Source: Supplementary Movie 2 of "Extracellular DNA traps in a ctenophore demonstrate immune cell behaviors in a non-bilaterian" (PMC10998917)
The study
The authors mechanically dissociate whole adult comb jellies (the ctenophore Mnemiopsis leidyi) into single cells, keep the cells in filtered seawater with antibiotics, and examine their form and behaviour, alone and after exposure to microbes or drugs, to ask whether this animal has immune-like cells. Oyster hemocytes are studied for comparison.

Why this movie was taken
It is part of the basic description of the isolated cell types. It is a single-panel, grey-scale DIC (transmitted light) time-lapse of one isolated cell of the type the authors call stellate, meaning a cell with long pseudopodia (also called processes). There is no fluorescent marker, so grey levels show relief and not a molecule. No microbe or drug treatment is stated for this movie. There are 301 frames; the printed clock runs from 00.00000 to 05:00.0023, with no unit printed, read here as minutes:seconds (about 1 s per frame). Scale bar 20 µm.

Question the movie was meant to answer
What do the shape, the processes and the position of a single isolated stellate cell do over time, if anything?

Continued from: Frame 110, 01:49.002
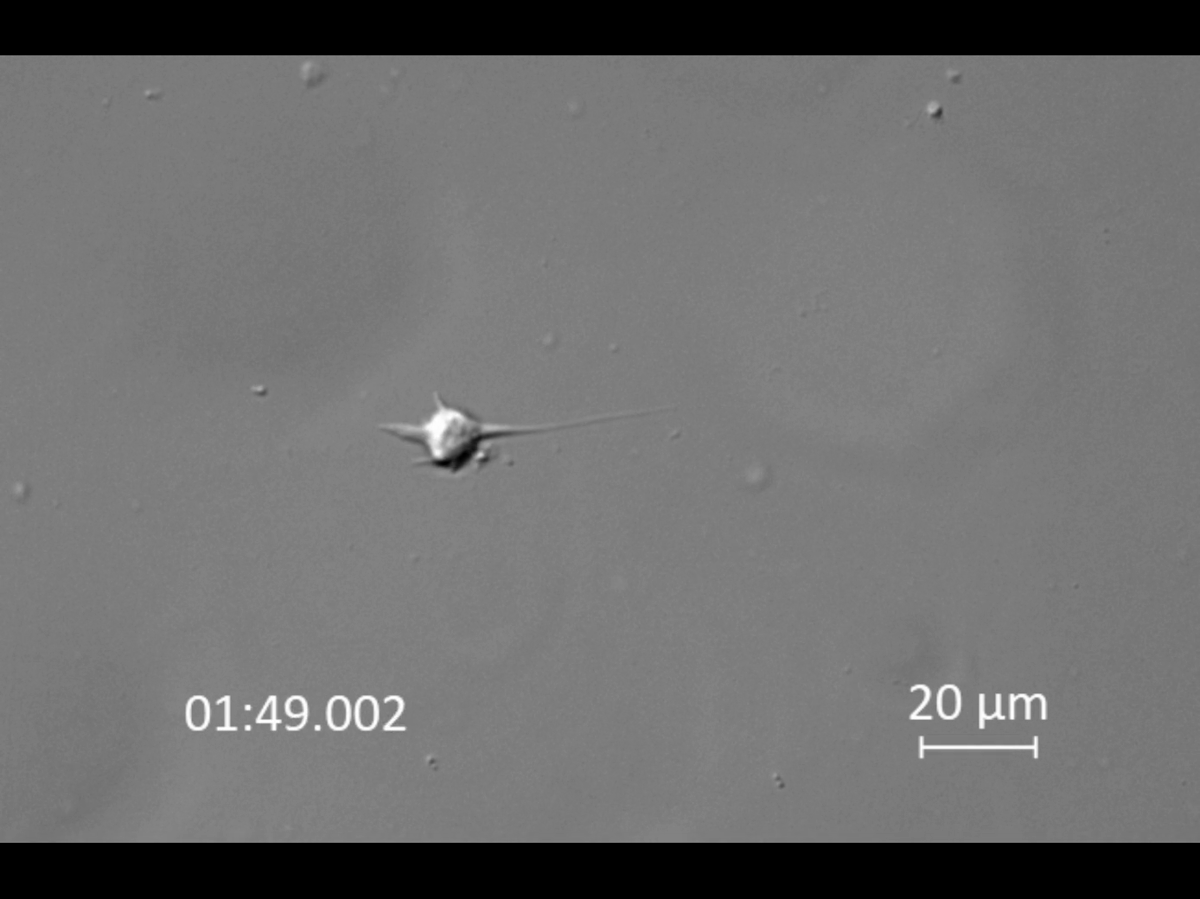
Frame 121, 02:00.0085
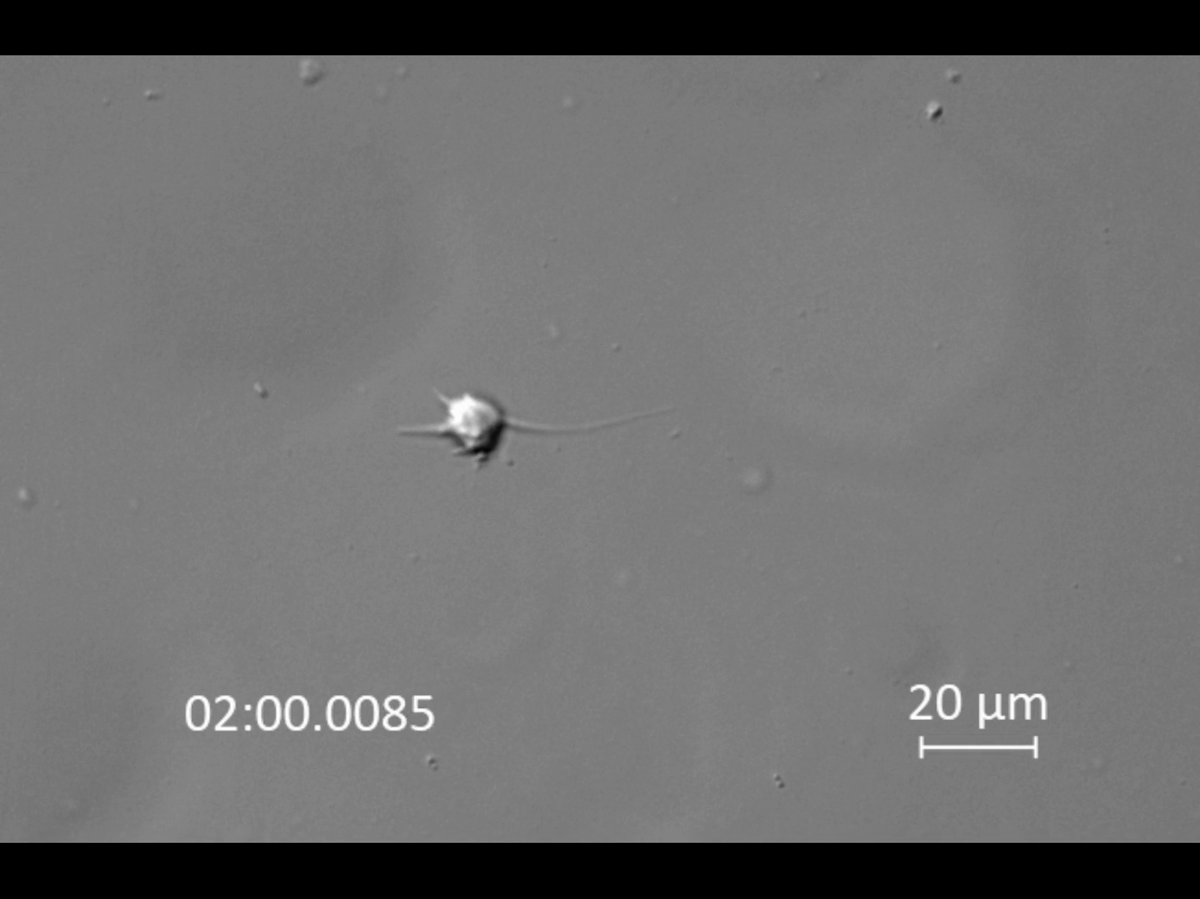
The cell now reverses, and its former rear arm goes slack. From about 01:51 this arm bows between a nearly fixed far tip and the body, and its thick base drains into a thread, probably as cytoplasm returns to the body. A bent thread bears little pulling tension, so my earlier claim that rear tension wins is weakened, at least for this stage. Local contraction or another attachment under the body could be moving it instead.

The body creeps back 1–2 µm, pauses, then shifts about 2 µm in the last 2 s, some 4 µm in all, partly sideways. The former front tip retreats by a similar amount, so that arm is carried along, thinning but hardly shortening, and its hold is probably weak. The bow flattens at the end although the tip-to-body distance has shrunk, suggesting that the thread is shortening and taking up slack.

One flank spike leans from a nearly fixed tip, so it may be stuck there. The body moves back against the clump, without clear uptake.

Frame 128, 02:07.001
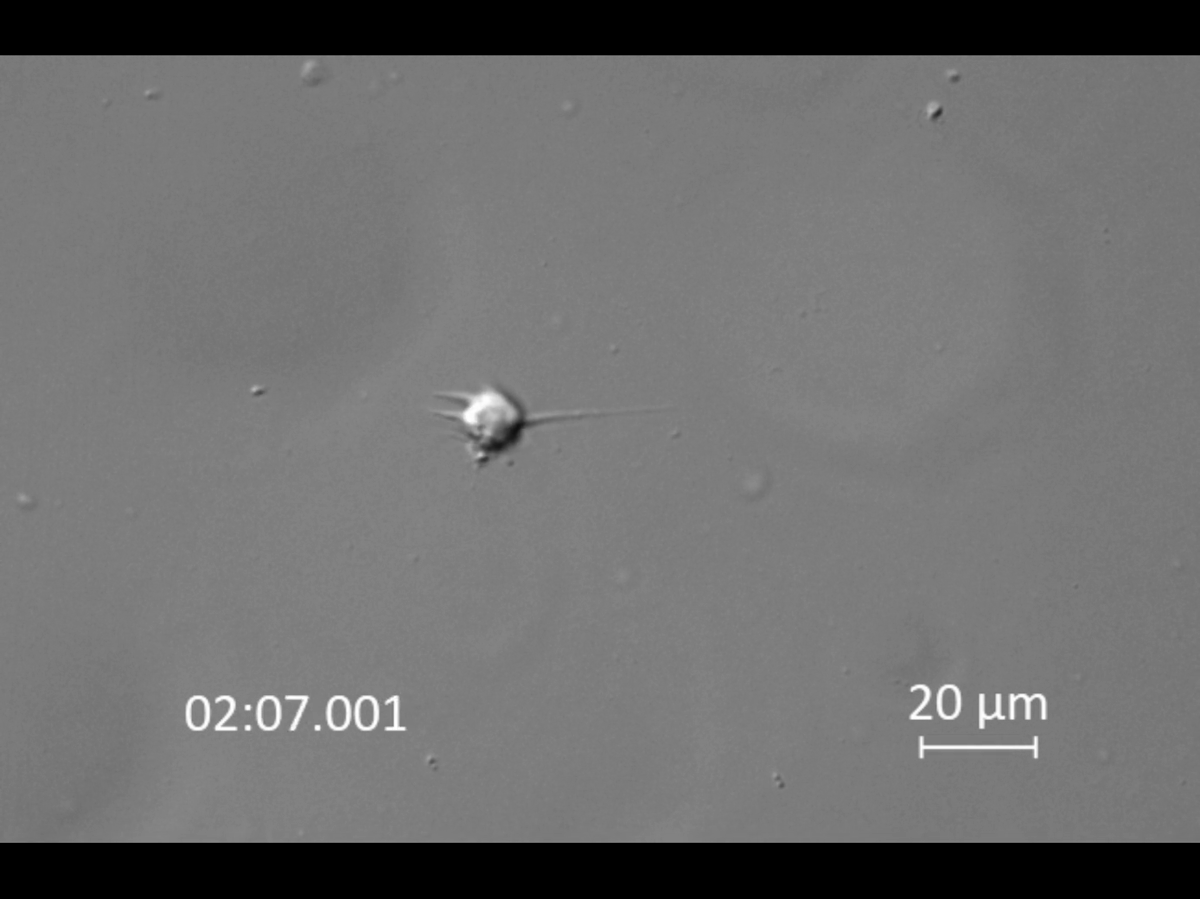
The cell continues its reversal, and the former rear arm now looks like the pulling side. Its slack thread straightens by about 02:04, with the far tip almost fixed, while the body slides some 3 µm toward it at a steady 0.4-0.5 µm/s. Body movement in that direction should have deepened the bow, so the thread has probably shortened, by contraction or by being taken back into the body. Its base thickens into a taper, consistent with cytoplasm flowing in. Renewed tension restores the pull I doubted while the thread was slack, although force generated under the body remains possible.

On the opposite side, the old leading arm holds its tip for about 2 s, then thins and is mostly withdrawn by 02:05, leaving short spikes. The upper spike's tip stays put and the spike lengthens as the body leaves, which fits a thread drawn from a stuck point. Another spike beside it, visible by 02:04, could be new or drawn out likewise. The clump remains beside the body, without clear uptake.

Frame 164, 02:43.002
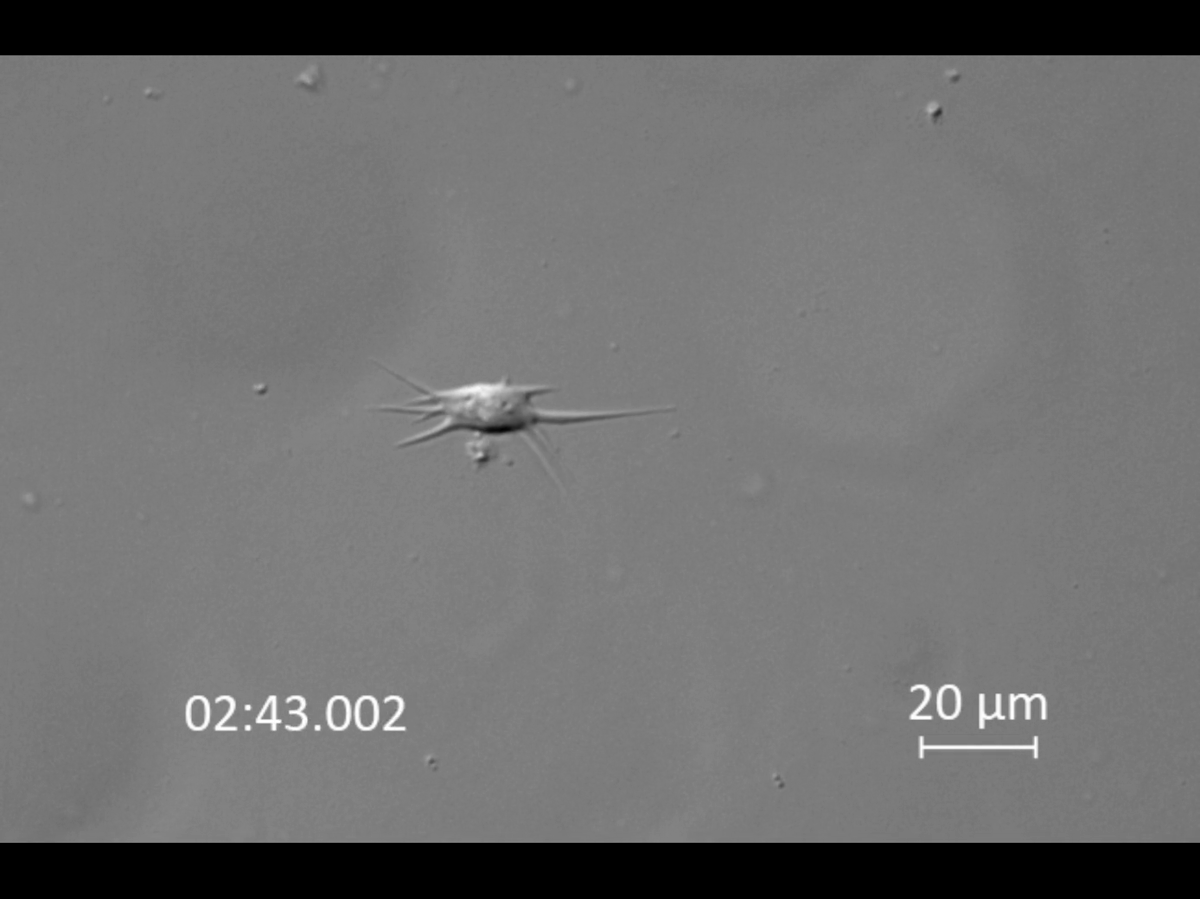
The cell stops reversing and sends out processes in several directions, finally taking the form its name "stellate" suggests. The body barely shifts along its old axis, so processes opposite the main arm that reach up to about 10 µm farther must be growing. Passive drawing from stuck points, which I favoured for the upper spike, cannot explain this; actin-driven extension is plausible but unproven.

New processes also swing and join others. One between the clump and the main arm grows to about 10 µm, sweeps some 40° in 4 s and lands on that arm's thinned thread at 02:20. The thread kinks where they meet and straightens by 02:24. The joined arm then thickens out to its old tip, so its recovery is partly bundling, probably followed by cytoplasmic refilling. Whether membranes fuse cannot be seen. Another process, on the flank away from the clump, reaches about 9 µm, then shortens and sweeps roughly 75° onto its neighbours between 02:32 and 02:37. A third, beside the clump, swings back and forth, so these tips are probably free and probing.

From about 02:31 the body changes from round to a spindle roughly 17 µm long, probably stretched between opposing arms. It also separates from the clump, which stays behind, arguing further against capture.

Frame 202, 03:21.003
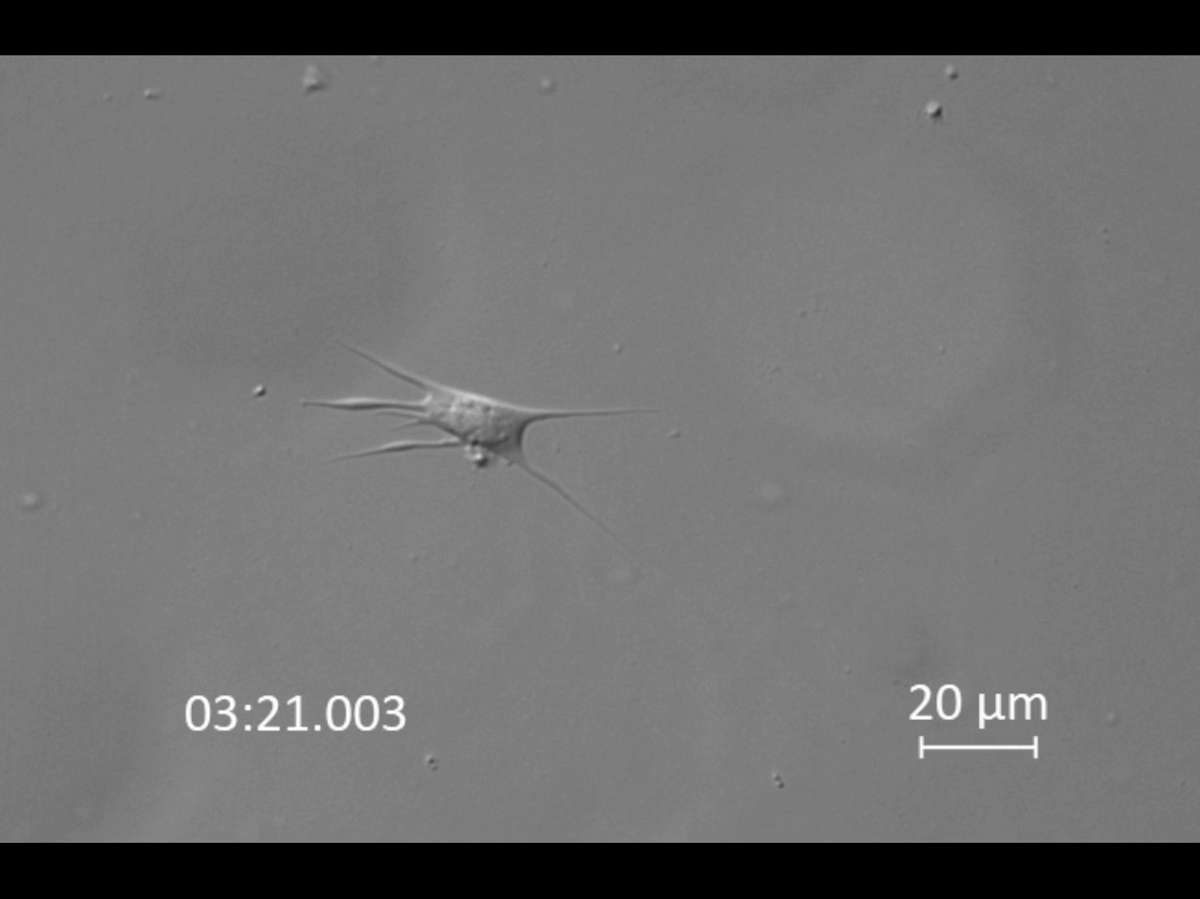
The cell is now spreading rather than crawling, paying out several long processes while its body stays nearly in place. Opposite the old main arm, the uppermost and lowest processes lengthen by roughly 7–11 µm, mostly before about 03:08. A short one beside the uppermost gains about 18 µm and becomes the longest, passing a neighbour that stops and shortens slightly. Such unequal growth points to local control of each tip, probably by actin assembly.

Joining also continues. By 02:50 two strands on the clump side close into a single process, whose tip gains about 12 µm over the interval, and a spike lying beside the main arm folds into its base.

The body loses much of its steep relief, so it has probably flattened. From about 02:56 its edge becomes a smooth concave arc between the clump-side process and the main arm, as in other adherent cells whose contractile cortex is held taut between anchors. The main arm thins and its visible tip retreats about 3 µm, perhaps supplying cytoplasm for the others; a thickened stretch in the longest process fits such delivery.

Opposed pulls probably balance, explaining the small net movement of a few micrometres. The spreading edge comes back against the stationary clump, so the separation I noted was temporary; uptake is still not visible.

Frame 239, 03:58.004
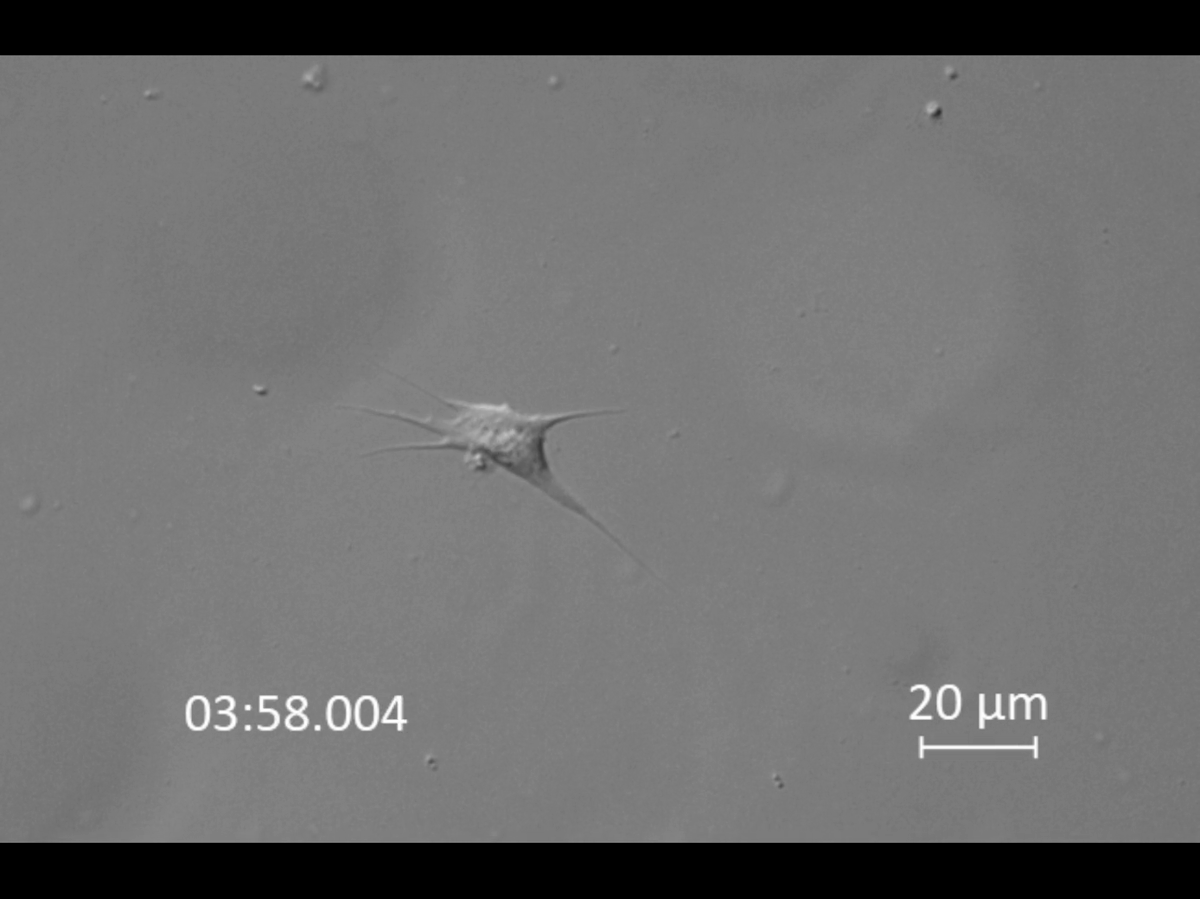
The cell has given up its balanced spread and commits to one arm, the process on the clump side of the old main arm. This arm extends first: its thin tip gains about 7 µm by 03:33 while the rest of the layout hardly changes, then nearly stops by about 03:39. Only afterwards does its base thicken into a broad taper while swollen stretches in the opposite processes thin, so cytoplasm is probably being redistributed into it.

The body hardly moves until 03:52, then shifts about 3–4 µm toward this arm in 6 s, while the upper two opposite processes lose roughly 3–6 µm at their visible ends; the third had been shortening earlier. The balance of pulls I proposed has therefore tipped, probably through contraction or firmer grip ahead, together with failing adhesion behind. The order is extension, then thickening, then body movement, suggesting that the arm is anchored and built up before it bears load. The old main arm also shortens by about 5 µm, so this is a turn, not a return along the old axis.

The body's surface roughens as it moves, perhaps from cortical contraction. The clump stays where it was, without visible uptake.

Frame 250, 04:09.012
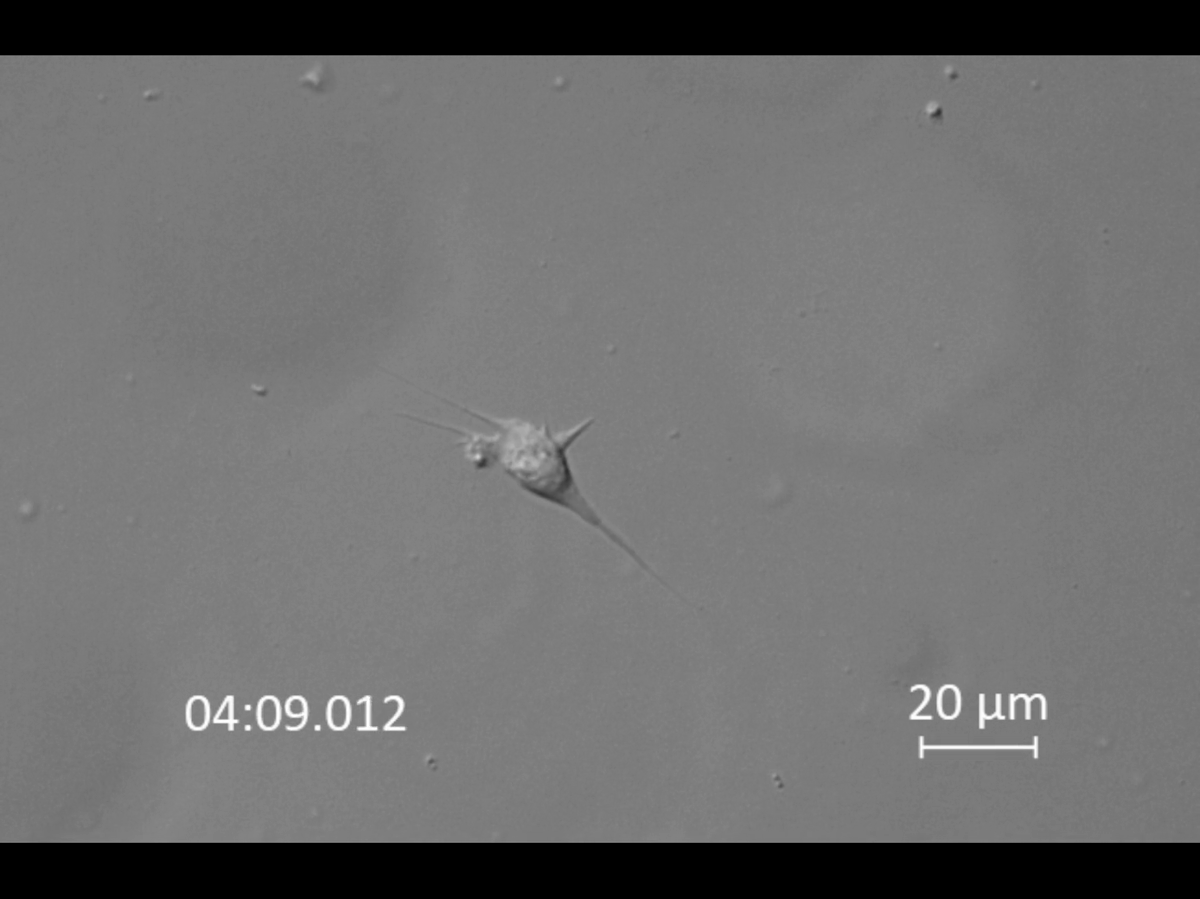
The cell is now carrying out the turn it prepared, moving its body about 6 µm along the thickened arm in 11 s while stripping away competing processes. The leading arm's visible tip gains about 6 µm, mostly by 04:07, so the front is being renewed as the body follows.

Each rear process yields differently. The lowest loses about 10 µm between 04:02 and 04:04, fast enough to suggest detachment and recoil, and its stub then disappears. The middle one retreats about as far by 04:05, then nearly holds. The upper keeps its end and is drawn into a thread about 10 µm longer, which supports passive stretching from an anchor. The old main arm halves into a stout spike, probably taken back into the body.

With fewer opposing pulls, the concave edge collapses and the body rounds up. The clump stays within about half a micrometre of its place, so the cell is not dragging it. As the body pulls clear, a short beaded bridge is left between clump and rear, continuous with the base of the middle process, which runs across the clump. The bridge is therefore probably part of the cell's own trailing process, stuck to the clump in passing, rather than a sign of uptake.

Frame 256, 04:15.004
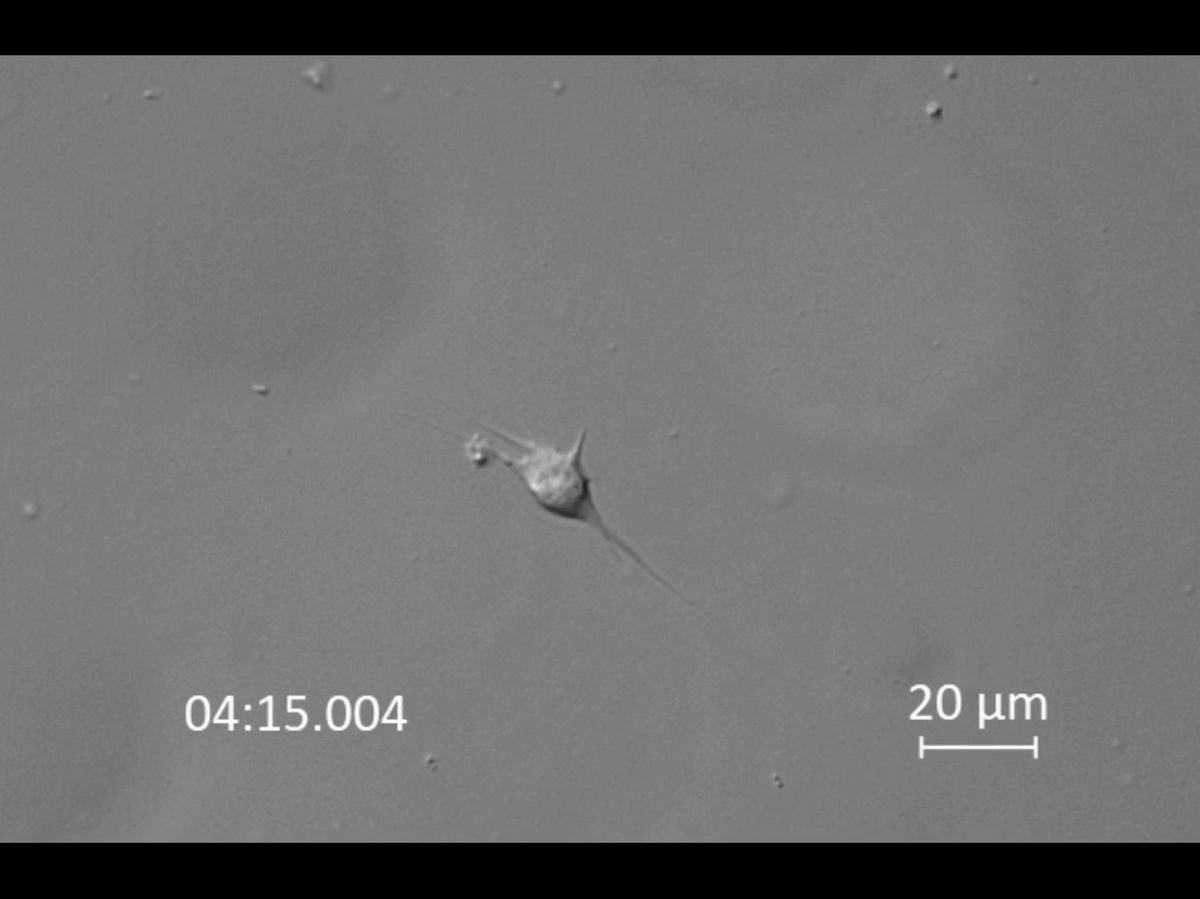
The cell is hauling its body along the arm it chose, about 5–6 µm in 6 s at a fairly steady 0.9 µm/s, the pace of its first crawl. The leading tip draws back about 3 µm by about 04:12 and becomes a blunt, distinct end that holds. The arm therefore shortens mainly because the body approaches, while its outer part thickens, probably as cytoplasm refills it out to a firmer attachment. Again the cell extends first, then pulls against a held front.

Resistance comes from behind. The rear draws out into tapered strands, making the body pear-shaped, while the two trailing threads fade but keep nearly the same far ends, as expected of anchored threads stretched and drained. The stout remnant of the old main arm swings backward because its tip lags the body, perhaps through weak adhesion.

The granular clump stays fixed as the bridge to the rear stretches to roughly 6–7 µm. The middle trailing thread reaches the clump from its far side and the bridge leaves it toward the body, so the clump probably pins one trailing process partway along and acts as another anchor. No uptake is visible.

